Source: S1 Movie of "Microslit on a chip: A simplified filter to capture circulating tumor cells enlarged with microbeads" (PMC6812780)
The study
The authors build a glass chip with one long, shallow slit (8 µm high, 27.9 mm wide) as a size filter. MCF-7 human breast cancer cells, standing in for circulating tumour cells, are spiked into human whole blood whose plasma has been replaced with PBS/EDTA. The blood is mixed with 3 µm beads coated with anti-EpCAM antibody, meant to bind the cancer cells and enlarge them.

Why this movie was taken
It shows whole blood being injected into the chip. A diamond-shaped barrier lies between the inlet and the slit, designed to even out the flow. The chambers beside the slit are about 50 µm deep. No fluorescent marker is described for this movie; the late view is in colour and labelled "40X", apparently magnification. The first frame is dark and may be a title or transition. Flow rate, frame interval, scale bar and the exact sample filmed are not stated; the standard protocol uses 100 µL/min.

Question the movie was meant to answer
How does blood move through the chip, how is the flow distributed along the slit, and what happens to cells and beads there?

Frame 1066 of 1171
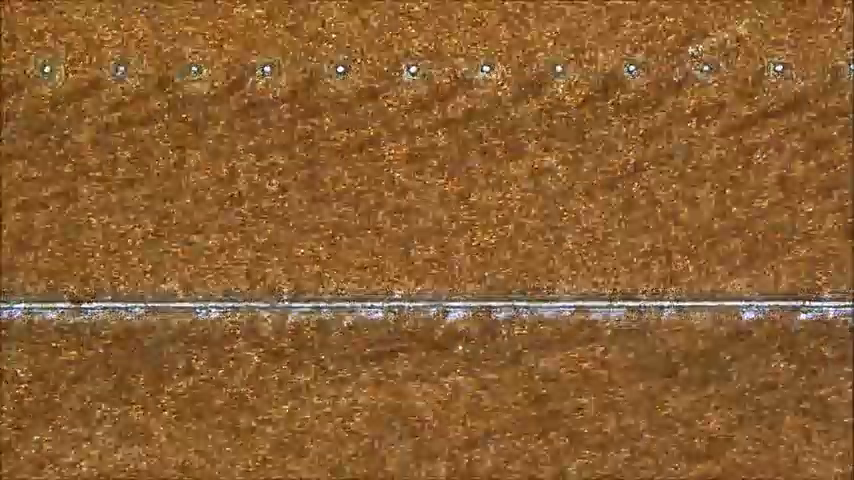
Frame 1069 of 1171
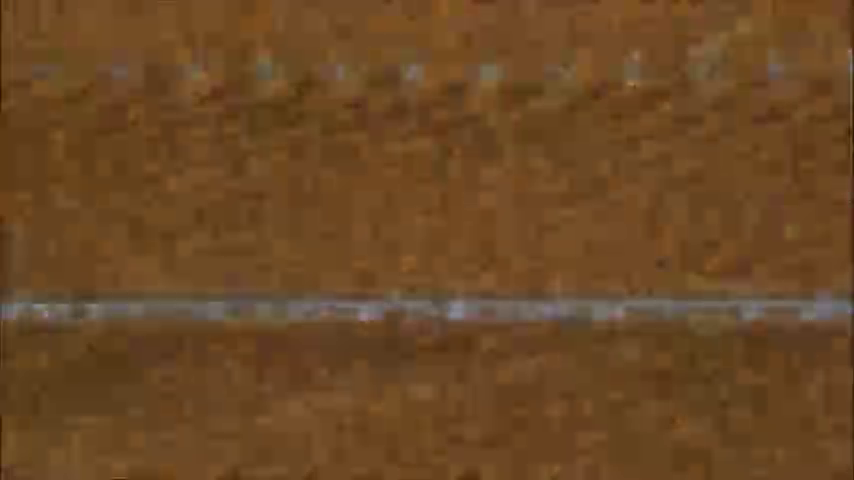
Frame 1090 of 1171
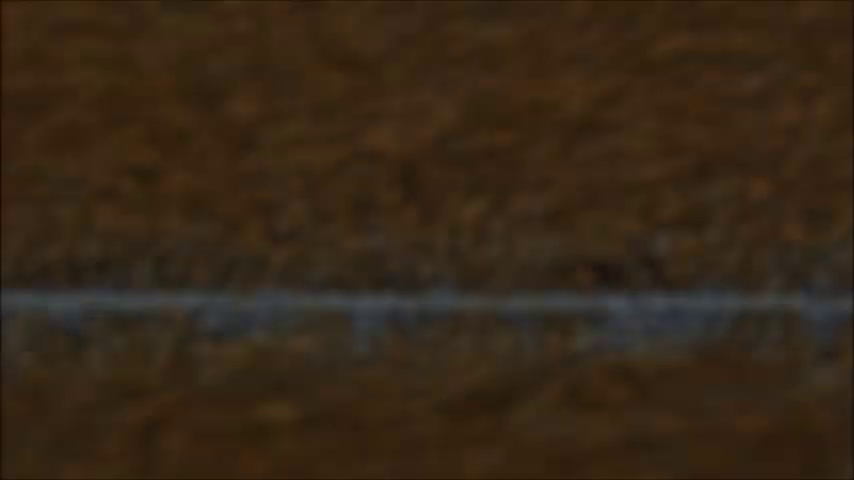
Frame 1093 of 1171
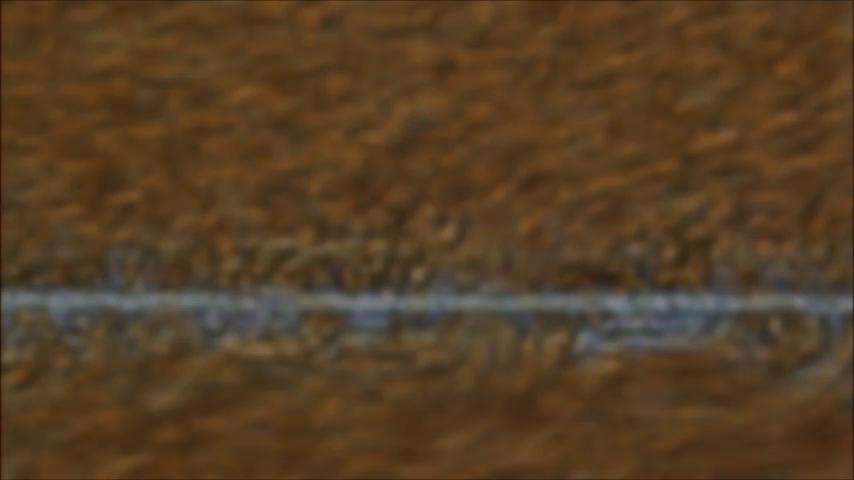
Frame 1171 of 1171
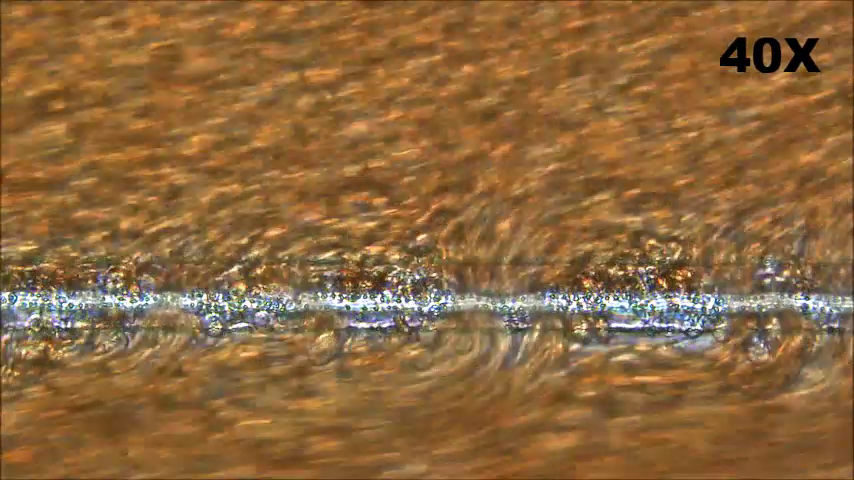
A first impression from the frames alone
A patchwork filter: red cells detour round obstructed stretches and cross through a few gaps. In the frames, red-cell streaks run obliquely along the chamber, steepen into the open gaps, emerge there and fan out beyond, while the stretches between stay in place. A slit meant to act as one even aperture is working locally as separate pores. From established knowledge, at a fixed total flow, blocking part of a slit raises speed and pressure in what remains open. The inference is that soft or thinly beaded tumour cells would be steered to the gaps and forced through there. The cause of the obstruction (beads, cells, debris or etched glass) is not shown.

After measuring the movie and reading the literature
Filter slit looks patchily clogged, flow uneven
In one close-up of a filter slit meant to act as one even opening, fixed patches of bead-sized particles and packed cells coincide with slow crossing of blood, while the clearer stretches pass it about two to three times faster.

The observation holds for the one field that could be measured; its cause is not tested. There is no empty chip, bead-free run, earlier image, pressure record or stain for this stretch.

The 40X field is fixed and its frames do not repeat. Red-cell texture can be followed for one kept interval, well above a mismatched control. Blood arrives from the right at a shallow slant. Far upstream its motion towards the slit is nearly even (CV 0.21); close to the slit it is patchy (CV 0.52 before, 0.64 after), with the average unchanged. On 4 of 4 rows near the slit, the most obstructed third of positions is slower than the least: medians 1.7-2.1 against 4.1-5.1 px per interval.

By stretch, 3 of 3 plugs are slower than average on both sides, and 3 of 5 clear stretches faster on both. The exceptions matter. Speckled x=240-285 is slow only downstream; two clear stretches fail on one side; upstream and downstream profiles agree only moderately (rho 0.41 for one row pair, 0.19 and not significant for another). A simpler obstruction score showed nothing upstream, so the later composite's correlation (-0.51 to -0.66) is exploratory. The unevenness of flow itself does not depend on either score.

The plugs hold still through the clip (half-to-half correlation 0.94). They contain crowded rings which, scaled by the SEM cross-section, are about 3.5 µm, fitting the 3 µm capture beads. Packed red material sits upstream and pale wakes downstream, unlike simple etched texture, and the washed slit in Fig 5B is mostly plain. Bead plugging is therefore likely but inferred; trapped leukocytes may contribute. The general slant comes from the diamond, whose streams converge centrally.

The paper uses this movie to illustrate uniform flow and says clogging is limited. It discusses blockage, pressure and possible escape in general and by simulation, but not this patchwork. At 10X pale patches cover about 51-72% of the slit in view, depending on threshold. That is a proxy for blockage, not comparable one-to-one with the modelled 8.3%.

The physics is ordinary: wider stream tubes into free pores, bypass round an occupied trap, pressure inverse to open pores, and suspected CTC loss after slit-filter clogging (nearest). Tumour cells being steered and forced through was not seen. Four of seven round outlet-side objects and one apparently bead-studded object persist, unidentified. The value is a caution for this chip, not a new phenomenon.

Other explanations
1. Etched-glass texture or bonding defect without retained material (about 0.08). For: ridge edges are static; no empty-chip image. Against: speed falls at speckled stretches; packed red material and pale wakes sit there; profilometry gave 8.10 ± 0.12 µm depth; Fig 5B looks plain. A local bonding defect partly closing the slit is not excluded.
2. Oblique flow from the diamond barrier alone (about 0.03 as cause of the patchiness). It explains the overall slant: at low power streams from both sides meet at a central line. The strong modulation appears only near the slit.
3. Compression, blur or a stationary object biasing PIV (about 0.03 for the whole pattern). PIV peaks vanish with mismatched frames, and 4 of 4 rows show slower crossing at the most obstructed third. It can explain single points, e.g. near x=765.
4. Plugs mainly of leukocytes, platelets or fibrin, beads as passengers (about 0.2; a sub-case of clogging). Stationary round objects of about 13-16 µm are present, and the authors say leukocytes stick. Only staining would settle it.

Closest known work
Nearest: PMC7730626 (opened at passages), slit-filter CTC isolation: the authors suggest that clogged pores raise filtration pressure at constant flow, so CTCs may pass regardless of size. Same consequence as the first reader's inference; multi-slit metal filter, no flow imaging in the passages read.
PMC6102238 (opened at passages): thinner stream tubes feed clogged pores and larger ones free pores; particles go to neighbours. Same mechanism; colloids at fixed pressure, discrete pores, flow through a free pore unchanged, so the fixed-flow assumption matters.
PMC8370995 (opened at passages): a cell trapped at a 7 µm gap stops flow there and redirects later cells through a bypass, by design.
PMC3637225 (opened at passages): P = µRQ/N(open pores); many tumour cells of about 15 µm squeeze through 5 µm pores.
PMC9803713 (opened at passages): permeable discontinuous clogs of about 4 µm rigid particles, by bridging where width is at least 2 particle diameters.
Left as new: only the case, one continuous slit in whole blood with a measured crossing-speed profile, and the untested possibility that the capture beads form the plugs.

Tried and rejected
Static fraction of variance as obstruction score: no upstream correlation. Automatic bead counting: 425 blobs, contaminated by texture; counts 10-22 per 30 px over plugs and 6-14 at the main gap, too unspecific to use as evidence. Hough circles: weak scores, upstream 'circles' scored about as well. Circle persistence: 4 of 7 outlet-side objects pass the random control. PIV at two or more intervals: little or no signal, so cells could not be followed further. Absolute speed not given: frame rate and scale are unstated. Fig 5B line spacing does not match the SEM trench width, so it was not used for scale. My first draft said 'several times faster' and 'at least seven' static objects; the counts did not support either and both were narrowed.

